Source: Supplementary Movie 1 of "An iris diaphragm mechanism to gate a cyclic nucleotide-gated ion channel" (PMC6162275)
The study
The authors use high-speed atomic force microscopy (HS-AFM) to image SthK, a prokaryotic cyclic nucleotide-gated ion channel, in lipid membranes in buffer, and examine its structure with different cyclic nucleotides. Earlier work showed that cAMP activates SthK, while cGMP is not an agonist and inhibits cAMP-induced activity.

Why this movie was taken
To follow the same channels before and after a ligand change. Purified SthK was reconstituted in E. coli lipids as a small 2D-crystal, adsorbed on mica and viewed from the intracellular face, which carries the cyclic nucleotide-binding domains. There are no cells and no fluorescent label; the image is surface topography, with brighter meaning higher. The fluid cell first holds 0.1 mM cAMP; cGMP is then added to 7 mM, according to the text after about 5 min of imaging (exact moment on the movie clock not stated). Left: frames at 1 per second. Right: 3-second moving average of the same data. Image size 200 x 175 nm; printed clock 0 to 622 s.

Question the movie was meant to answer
Does the surface or arrangement of the channels change after cGMP is added, and if so, where and when?

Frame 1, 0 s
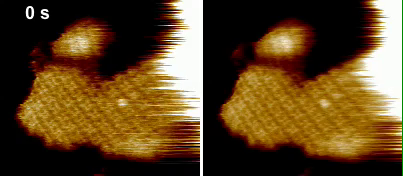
The SthK channels sit packed side by side in E. coli lipid, with their intracellular faces toward the tip. Each channel is a tetramer: four subunits surround one pore, and each carries a cyclic nucleotide-binding domain (CNBD) beneath the membrane, linked to the pore helices by a C-linker. In related channels, cAMP closes the CNBD around itself and the C-linker passes that movement to the gate. cGMP occupies the same pocket without driving effective opening. Here 7 mM cGMP will compete with 0.1 mM cAMP, a 70-fold excess, so the experiment asks whether exchanging the ligand moves the CNBDs or rearranges the channels.

At 0 s the channels are in 0.1 mM cAMP, near the concentration that half-activates purified SthK (about 60 to 110 µM, PMC7744796), so many sites are probably occupied but perhaps not all. They form one continuous lattice whose regular rows of CNBD protrusions are clearest on the side away from the tall neighbouring material and sharpen in the 3 s average. The rows repeat about every 13.5 nm one way and 12 nm the other, roughly two channels per repeat, so neighbouring channels do not look identical. The CNBDs hold similar average positions from one repeat to the next, although topography cannot show whether pores are open. Most of the patch has a fairly even height, apart from a small raised spot, possibly one or a few protruding channels or adsorbed material, and a broader raised area near one margin. Beside the tall material, poor tip tracking obscures the channels, so apparent height changes there would be unreliable.

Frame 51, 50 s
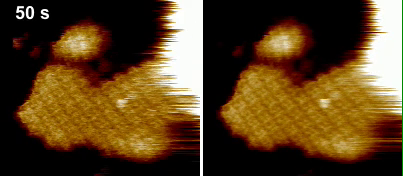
The channels hold their arrangement through 50 s, giving a steady baseline, probably still in cAMP alone given the roughly 5 min reported before cGMP. The patch keeps its outline with no clear gain or loss of channels, and the rows of CNBDs keep their spacing and direction in the averaged image. The rows are fainter in the single scan at 50 s, but fade and sharpen between scans, so this is imaging noise and not CNBDs losing order. Individual sites probably release and rebind cAMP during this time, but any resulting domain movements are too brief, too small or too unsynchronised to shift the surface seen here.

The small raised spot stays at the same place in the lattice, which favours a protruding channel or firmly attached material over something drifting across the surface. A fainter spot beside it comes and goes. Low material along the free margin also flickers, probably loosely held lipid or protein, while the packed channels stay fixed.

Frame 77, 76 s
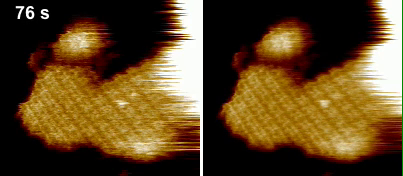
The channels keep the same packing through 76 s, so this interval extends the baseline, probably still in cAMP. The CNBD rows stand out more clearly at 76 s and can now be followed past the small raised spot toward the tall material, showing that the ordered array reaches further that way than the earlier scans resolved. The rows keep their spacing and direction, and their clarity rose and fell on the way here, so better tip tracking explains this more simply than a shared CNBD movement.

The raised spot keeps its lattice position but looks smaller in the last scans. It may be settling or partly worn by the tip, though its shape varies too much between scans to call this a change in one channel. Low material in the gap between the patch and the separate rounded island keeps changing shape without joining the lattice, as expected for loosely held lipid or protein that lacks the channels' packing contacts.

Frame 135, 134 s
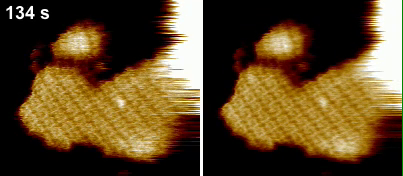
The channels keep the same lattice through 134 s, still probably in cAMP, and at 134 s even the single scan resolves the CNBD rows across most of the patch. The rows keep their direction and spacing, and no channel visibly leaves or joins the array. Contacts between neighbouring channels, with the surrounding lipid and the mica support, probably hold each tetramer in place. Each CNBD probably binds and releases cAMP many times over this interval, too quickly and too independently to alter this average surface. After more than two minutes, repeated scanning has not visibly disordered the array, so a lasting, array-wide change after cGMP would be harder to blame on tip damage.

The raised spot is prominent again at 104 s and persists at 134 s in the same lattice position, so my earlier suggestion that it was settling or being worn away is not supported. Its fainter neighbour still comes and goes. The shifting border with the tall material reflects tip tracking and gives no evidence of channel movement.

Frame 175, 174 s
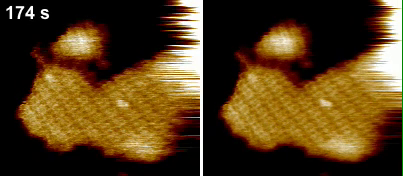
The channels keep their lattice through 174 s, still probably in cAMP, with the rows of CNBDs holding their direction and the patch keeping its outline. The rows look weaker in the single scan at 174 s and somewhat softer in the average. A similar weakening at 154 s had reversed by 160 s, so this is not yet evidence of CNBD movement. If cGMP were already acting, the loss of contrast should persist and deepen.

The raised spot lengthens at 168 and 174 s, probably because its intermittent neighbour now stands high beside it. Two adjacent protruding channels, or adsorbed material spanning two sites, could explain this, and neither requires a ligand response. A small raised site near the corner facing the island is also clearer in several scans.

Beside that corner, the low material has kept a strand-like shape since 140 s, so it is less mobile than I suggested earlier. It is probably lipid or protein attached to the patch margin, and it shows no ordered rows.

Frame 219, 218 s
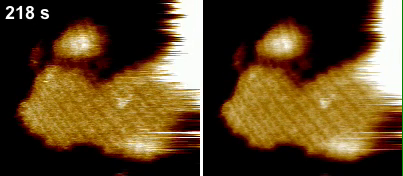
The channels keep their lattice through 218 s, still probably in cAMP, and the fading of the CNBD rows at 174 s did not last. The rows are clear again in the average from 180 to 196 s, which argues against cGMP having acted then. They soften once more from 204 s, and at 218 s the single scan barely resolves them, while the average still shows rows with the same direction and spacing. The channels therefore remain ordered. Worse tip tracking is the simpler cause, since the poorly tracked area beside the tall material also widens at 218 s, but a second, longer softening deserves watching.

The raised spot dims at 188 and 196 s, recovers, and splits into a few small peaks at 218 s. These could be CNBDs of one or two protruding channels, or loosely held material.

The strand at the patch corner separates and reconnects, so it is more mobile than I said at 174 s, probably flexible lipid or protein tethered weakly to the margin or the mica.

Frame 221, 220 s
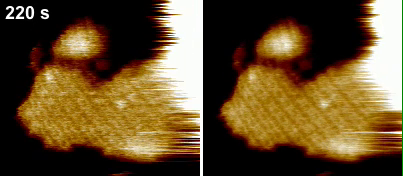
The channels show no measurable change over these 2 s and keep the same lattice, probably still in cAMP. The CNBD rows are as distinct in the average at 220 s as at 218 s, with the same direction and spacing, so two seconds neither deepen nor undo the softening that began near 204 s. Row contrast remains within the range seen since the start, which favours variable tip tracking over the start of a cGMP response. A ligand effect should persist while 7 mM cGMP remains in the bath.

The cluster of small peaks at the raised spot has shrunk to one compact peak at the same lattice position, while the raised site near the corner facing the island stands out more. Both have varied this much before, so neither is evidence of a channel changing shape. The tall material appears to reach further over the patch, but its streaked border shows the tip failing to follow the steep step, so the channels there cannot be read.

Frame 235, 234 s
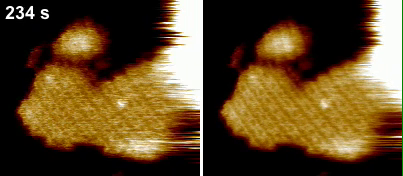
The channels keep the same lattice through 234 s, still probably in cAMP. The CNBD rows weaken briefly toward the tall material at 222 to 224 s, then from 226 s run clearly in the average past the raised spot, with their earlier direction and spacing. That recovery weakens the idea that the softening since 204 s was an early cGMP response. The single scan at 234 s is grainier, but the average shows no matching loss of order.

The two small raised sites behave independently. The one within the array stays compact and prominent, while the one near the corner facing the island fades from about 228 s and is only faint at 234 s. A bath-wide ligand change should reach both, so local flexing of a protruding channel or loosely held material is more likely. The low gap that widens beside the tall material is streaked by poor tip tracking, so it does not show channels leaving the array.

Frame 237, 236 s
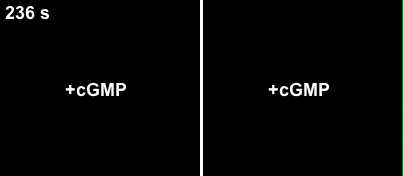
The channels now go from cAMP alone to cAMP plus excess cGMP: the movie replaces the image with a "+cGMP" card at 236 s, so no channel can be seen at this moment. The card places the addition earlier on this clock than the roughly 5 min I was using, and supports reading the ordered lattice through 234 s as the cAMP baseline.

Underneath, cGMP probably has to mix through the fluid cell and diffuse to the CNBDs, which face the bath. As each cAMP leaves its pocket, cGMP at up to 70-fold excess is likely to take its place, although final occupancy also depends on the two affinities. Exchange need not be simultaneous across the four subunits or across channels.

A ligand response should appear across many channels and persist. Injection can also disturb the tip or shift the patch, so a brief change on return would not be enough.

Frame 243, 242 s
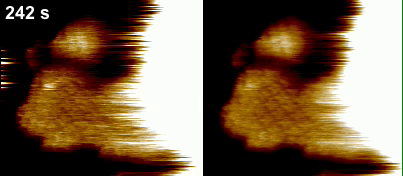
The channels remain together as one patch after the cGMP card, so the addition did not detach or break up the membrane. At 242 s the patch keeps its broad outline beside the rounded island. The CNBD rows are weaker everywhere than in any scan in cAMP, at roughly half their usual contrast. They are weakest on the side away from the tall material, where the surface is almost smooth, while the interior still shows a fine, partly aligned texture in the average.

cGMP has probably begun replacing cAMP, although the movie cannot show occupancy, and the card may hide more real time than its few seconds on the clock. Early CNBD movement could blur the rows, starting at the margin, but tip disturbance from the injection could also lower contrast across the whole patch. A ligand effect is therefore likely but not yet established.

The raised site near the corner facing the island is prominent again, while the compact one within the array is not distinct. Both varied before cGMP, so neither reports the ligand change.

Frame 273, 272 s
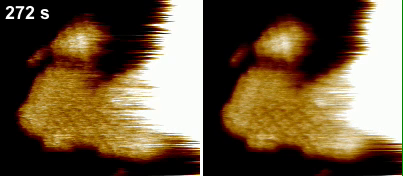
The channels now differ by place in the array, probably an early response to cGMP. In the centre, the CNBD rows recover over about 10 s after 242 s and at 272 s show clearly in the average with their earlier direction, so imaging disturbance probably caused the loss of contrast there. Along the free margin and the side facing the island, the rows do not recover. A band roughly 30 nm wide stays smooth from 242 s to 272 s without clearly widening.

If cGMP is replacing cAMP, marginal channels, with fewer neighbours holding them, could change first: CNBDs that move to a new position or move more would blur the rows. Slower ligand access to the centre is a less likely cause, since diffusion across a patch this small is very fast. The band is not yet higher above the centre than it was in cAMP, so a rise of the CNBDs is not shown, and the difference must persist or spread.

The raised site near the corner fades into its surroundings by 262 s, which its earlier variability could explain.

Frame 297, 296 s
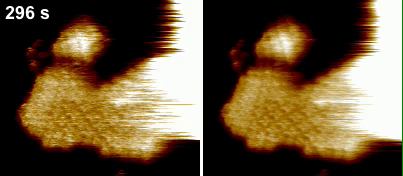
The channels keep two surface states side by side through 296 s: a centre with clear CNBD rows, and a smooth zone along the free margin and toward the island. The contrast has now lasted over 50 s, longer than the softening episodes in cAMP, which favours a sustained response to cGMP over injection disturbance. The centre's rows keep their direction and spacing, so the tip can still resolve the lattice where it remains; a general loss of resolution cannot explain the smooth zone. The zone looks slightly brighter, but no more so than this margin did in cAMP, so only its smoothness is evidence so far.

If this is the ligand response, marginal CNBDs have probably moved or become more mobile, while neighbour contacts may hold central channels in their cAMP-like arrangement. The boundary is diffuse and shows no clear advance, so spreading is not established.

The strand beside the corner breaks into small separate pieces by 284 s, consistent with weakly tethered lipid or protein. A bright spot near the free margin at 292 s is gone by 296 s.

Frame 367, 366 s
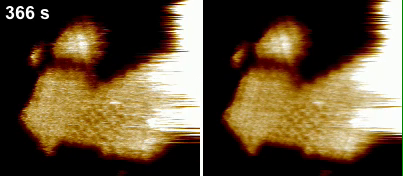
The channels now convert inward, and much of the advance comes in one step. The smooth zone's boundary with the deep CNBD rows stays put through 338 s, but at 340 s the smooth state has moved about 20 nm further toward the tall material. The remaining rows then shrink slowly to a compact group below the raised spot by 366 s. This supplies the advance I could not establish at 296 s. Sharp rows beside the smooth surface make general loss of tip resolution an unlikely cause. The smooth zone also now stands clearly higher than the centre, a difference that grows from about 320 s.

In the same 2 s, the lobe at the lower margin narrows by about 6 nm on one side and lengthens by about 4 nm into a persistent point, so channels there probably repacked as they converted. The single-scan panel is replaced by a smoothed image only at 340 s, so an edit may hide real time and the speed of the step is uncertain.

In cryo-EM structures, activated SthK holds its CNBDs closer to the membrane and in a wider ring than resting SthK (PMC9663499). cGMP therefore probably lets them move away and draw in, and contacts between channels may make conversion easier beside channels that have already changed. A faint, fine texture in the converted zone suggests new packing and not simple disorder.

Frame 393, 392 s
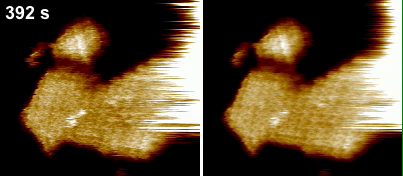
The last channels in the lower, cAMP-like state are now converting. The compact group of clear CNBD rows shrinks from its side facing the free margin between 366 and 380 s. A small cluster remains in the average at 388 s, close to the tall material, and at 392 s only a faint trace is left. Because clarity has fluctuated before, complete conversion still needs later scans. Losing the old state last in the interior fits the inward spread described at 366 s.

The converted zone shows fine, closely spaced lines at 388 s in the average. This strengthens the case that these channels keep an ordered packing, with cGMP probably leaving their CNBDs taller and less deeply separated. The patch keeps its outline, so large-scale channel loss is unlikely.

The long-lived raised spot is prominent at 390 s and only weak in the 392 s scan, a flicker like its earlier ones and not a response to its surroundings rising. A new bright feature appears in the converted zone at 384 s and lies nearer the centre by 392 s, so it is probably loosely held material rather than a fixed channel.

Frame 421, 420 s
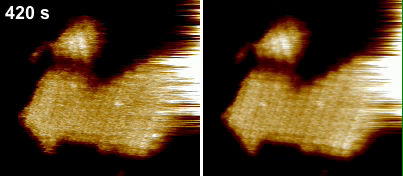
The readable channels have now essentially all left the cAMP-like state and sit in a tighter lattice. The last trace of deep CNBD rows does not recover between 396 and 420 s, and the patch interior is more even in height, supporting a lasting response to cGMP that reached the interior last. Fine, closely spaced lines become clear in the average from 412 s and cross both the early- and late-converted regions.

These lines run about 45 degrees from the deep rows, yet the lattice itself has not turned. In cAMP neighbouring channels alternated, giving a two-channel repeat; that alternation is gone, so the lines now follow single rows of channels along directions already present before. The single rows have drawn closer, from about 10.0 and 8.1 nm apart to 9.3 and 7.2 nm, and the distance from the long-lived raised spot to the outer margin has fallen from about 100 to 92 nm. Loss of CNBD differences and closer packing of whole tetramers therefore probably go together, although drift limits the exact spacings.

The bright feature moves from the interior at 396 s to the free margin by 412 s and is gone by 416 s, which fits loose material drifting or being pushed by the tip over intact channels. The long-lived raised spot is distinct again. A second small spot flickers at 394 s and stays at the same site from about 400 s, possibly adsorbed material left behind.

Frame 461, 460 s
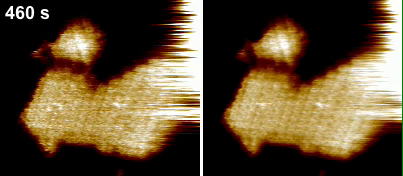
The channels stay in their converted state through 460 s, as expected if cGMP continues to hold most CNBD pockets. The deep rows seen in cAMP have not returned anywhere readable for about a minute, longer than the brief softenings before cGMP, so the conversion looks stable on this timescale. The average at 460 s shows a fine, regular lattice across the interior, with small closely spaced protrusions, which strengthens the view that the channels settled into another ordered arrangement and did not become disordered. Individual sites probably still exchange ligand, but cGMP's excess would make cAMP rebinding too rare to restore the old surface. The slightly brighter patch at 460 s is too small and uniform a change to read as CNBDs rising further.

Streaky material appears near the pointed margin at 428 and 432 s and is gone by 440 s, leaving the lattice intact, so it was probably loose and swept by the tip. The two raised spots keep their places while varying in brightness, which favours firm attachment.

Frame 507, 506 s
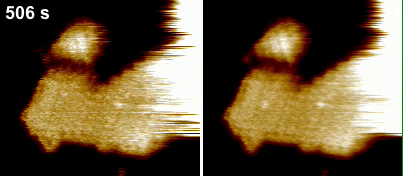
The channels remain in the converted state through 506 s, with no deep cAMP-like CNBD rows returning in the readable area. This extends the stable period to about 85 s, as expected if excess cGMP keeps most pockets filled. The average shows the fine lattice clearly at 468 to 484 s, then more weakly by 498 and 506 s. Tip tracking beside the tall material also worsens at 506 s, so reduced resolution is a simpler explanation than the CNBDs losing order. The patch keeps its outline, which argues against slow channel loss following the conversion.

The second raised spot brightens by 468 s and gains a short extension that lasts through 498 s, then fades from the single scan at 506 s while a faint trace remains in the average. A change this local, while the surrounding lattice stays put, fits adsorbed material or one or two flexible channels better than a further response to cGMP.

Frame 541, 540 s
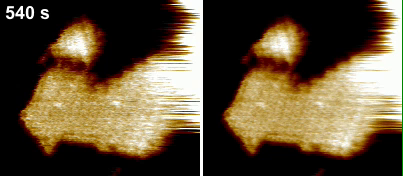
The channels stay in their converted state through 540 s, now about two minutes after the last deep CNBD rows disappeared. That is what a new resting arrangement would look like while cGMP keeps most pockets filled. The fine lattice, weak at 506 s, returns in the average as closely spaced lines across the interior, clearest around 516 to 534 s. Its fading was therefore probably a loss of tip resolution and not CNBDs losing order.

From 512 s the tip follows more of the surface beside the tall material, and the channels exposed there show no cAMP-like rows either. This fits conversion having reached that side too, though tracking there is still too poor to be sure.

The second raised spot, which had faded at 506 s, is back by 516 s, sometimes as two small peaks, and remains at 540 s. It was therefore not lost, and flexible protruding CNBDs or firmly attached material both remain possible.

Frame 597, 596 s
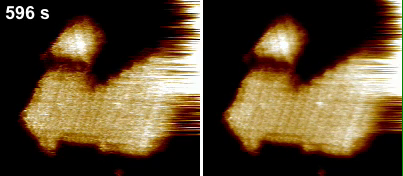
The channels remain an ordered, converted lattice through 596 s, and the order is now easier to see. The CNBD rows are faint at 548 to 576 s, then emerge at 588 s and run as closely spaced parallel lines across most of the patch at 596 s, even in the single scan. This supports the view that cGMP left the channels in a regular packing with a changed surface, and did not disorder them.

The sharpening could also mean that some CNBDs are lowering again. However, the relief still looks shallower than the deep rows in cAMP, no distinct low central zone with a boundary has returned, and excess cGMP gives no obvious reason to reverse. Better tip resolution, or slow settling of the packing into better register, is more likely; later scans must show whether it lasts.

The second raised spot, bright at 576 s, is not distinct at 588 or 596 s, but it has faded and returned before. The long-lived spot keeps its place, and the patch outline holds.

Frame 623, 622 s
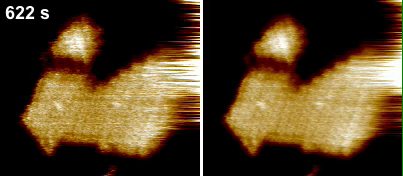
The channels end the movie still in the converted state, about 200 s after the last deep CNBD rows disappeared. The sharper rows at 596 s persist at 600 s, then fade by 604 to 612 s and return only faintly in the average at 618 and 622 s. Their spacing stays the same and no lower central zone re-forms, so the sharpening was probably variable tip resolution, which weakens both CNBD lowering and slow settling into better register as explanations.

The second raised spot returns at 608 and 612 s, is missing from the scan at 618 s and is back at 622 s, still compatible with flexible CNBDs or attached material.

Across the movie, a lattice steady in cAMP changed after cGMP was added. The margin was already altered when images resumed, and the interior followed unevenly, finishing about two and a half minutes later on the displayed clock. cGMP probably let the CNBDs rise from the membrane and the channels pack more tightly, with neighbour contacts slowing the spread. Without washout or an equally long cAMP-only control in this movie, reversibility and slow scanning effects remain untested here, and topography cannot show whether the pores closed.

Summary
SthK channels are tetramers whose intracellular CNBDs, facing the tip, bind cAMP or cGMP. C-linkers connect the CNBDs to the pore. In 0.1 mM cAMP, the channels kept a regular lattice with deep CNBD rows from 0 to 234 s, repeating every two channels. The rows softened at times but never disappeared.

The "+cGMP" card covers 236 to 240 s. When images resumed at 242 s, a band about 30 nm wide along the free margin was already nearly smooth, and it stayed smooth while the central rows recovered. The boundary hardly moved until 338 s. At 340 s it had jumped inward by about 20 nm, then it crept further, and the last deep rows were gone by about 396 s. A finer, shallower lattice persisted to 622 s.

cGMP probably replaced cAMP in most pockets and let the CNBDs move away from the membrane, the reverse of the movement seen between resting and activated SthK structures (PMC9663499). Contacts between channels probably shaped the spread. The movie shows neither ligand occupancy nor pore state.

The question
Yes, both the surface and the arrangement change after cGMP: compare the deep rows at 0 s with the shallower, finer texture at 420 and 622 s. Single rows of channels draw together from about 10.0 and 8.1 nm apart to 9.3 and 7.2 nm, and the alternation between neighbours disappears. Where is answered for the readable area: the free margin first, the interior last. When is only partly answered. Exact onset is hidden by the card, and the 340 s step coincides with a smoothed image in the single-scan panel, so the clock may hide an edit there. Channels beside the tall material are hard to read. This movie has no washout or equally long cAMP control. In companion movies of the same study, however, another patch kept its rows for over a minute and a half after the card before changing (Supplementary Movie 2), and deep rows came back in part of a converted patch after return to cAMP (Supplementary Movie 3). Injection alone or tip damage is therefore an unlikely cause.

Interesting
First, conversion took minutes, waited at a fixed boundary for over a minute and then advanced in a step, although diffusion across this patch should be much faster. Neighbouring channels may hold each other back until a group gives way together. I am moderately confident; compare patches of different sizes and isolated channels, and film the step without any cut.

Second, the fine lines at 420 s run about 45 degrees from the deep rows at 0 s, yet the lattice did not turn. The lines change direction because the two-channel alternation is lost, leaving a repeat of probably one channel. The area per channel falls by about 15%, from roughly 82 to 69 nm², and one marginal lobe narrows into a point during the 340 s step. A narrower CNBD ring in the resting state could allow this closer packing. I am fairly confident of the lost alternation and moderately confident of the tightening, since scan drift can distort spacings; check it with drift-corrected unit cells as cGMP is washed out into cAMP.

Third, one raised spot kept roughly its place through conversion, while another, steady from about 400 s, flickered to the end. They could be protruding channels or adsorbed material. Confidence is low; test whether they align with lattice sites and respond to ligand reversal.

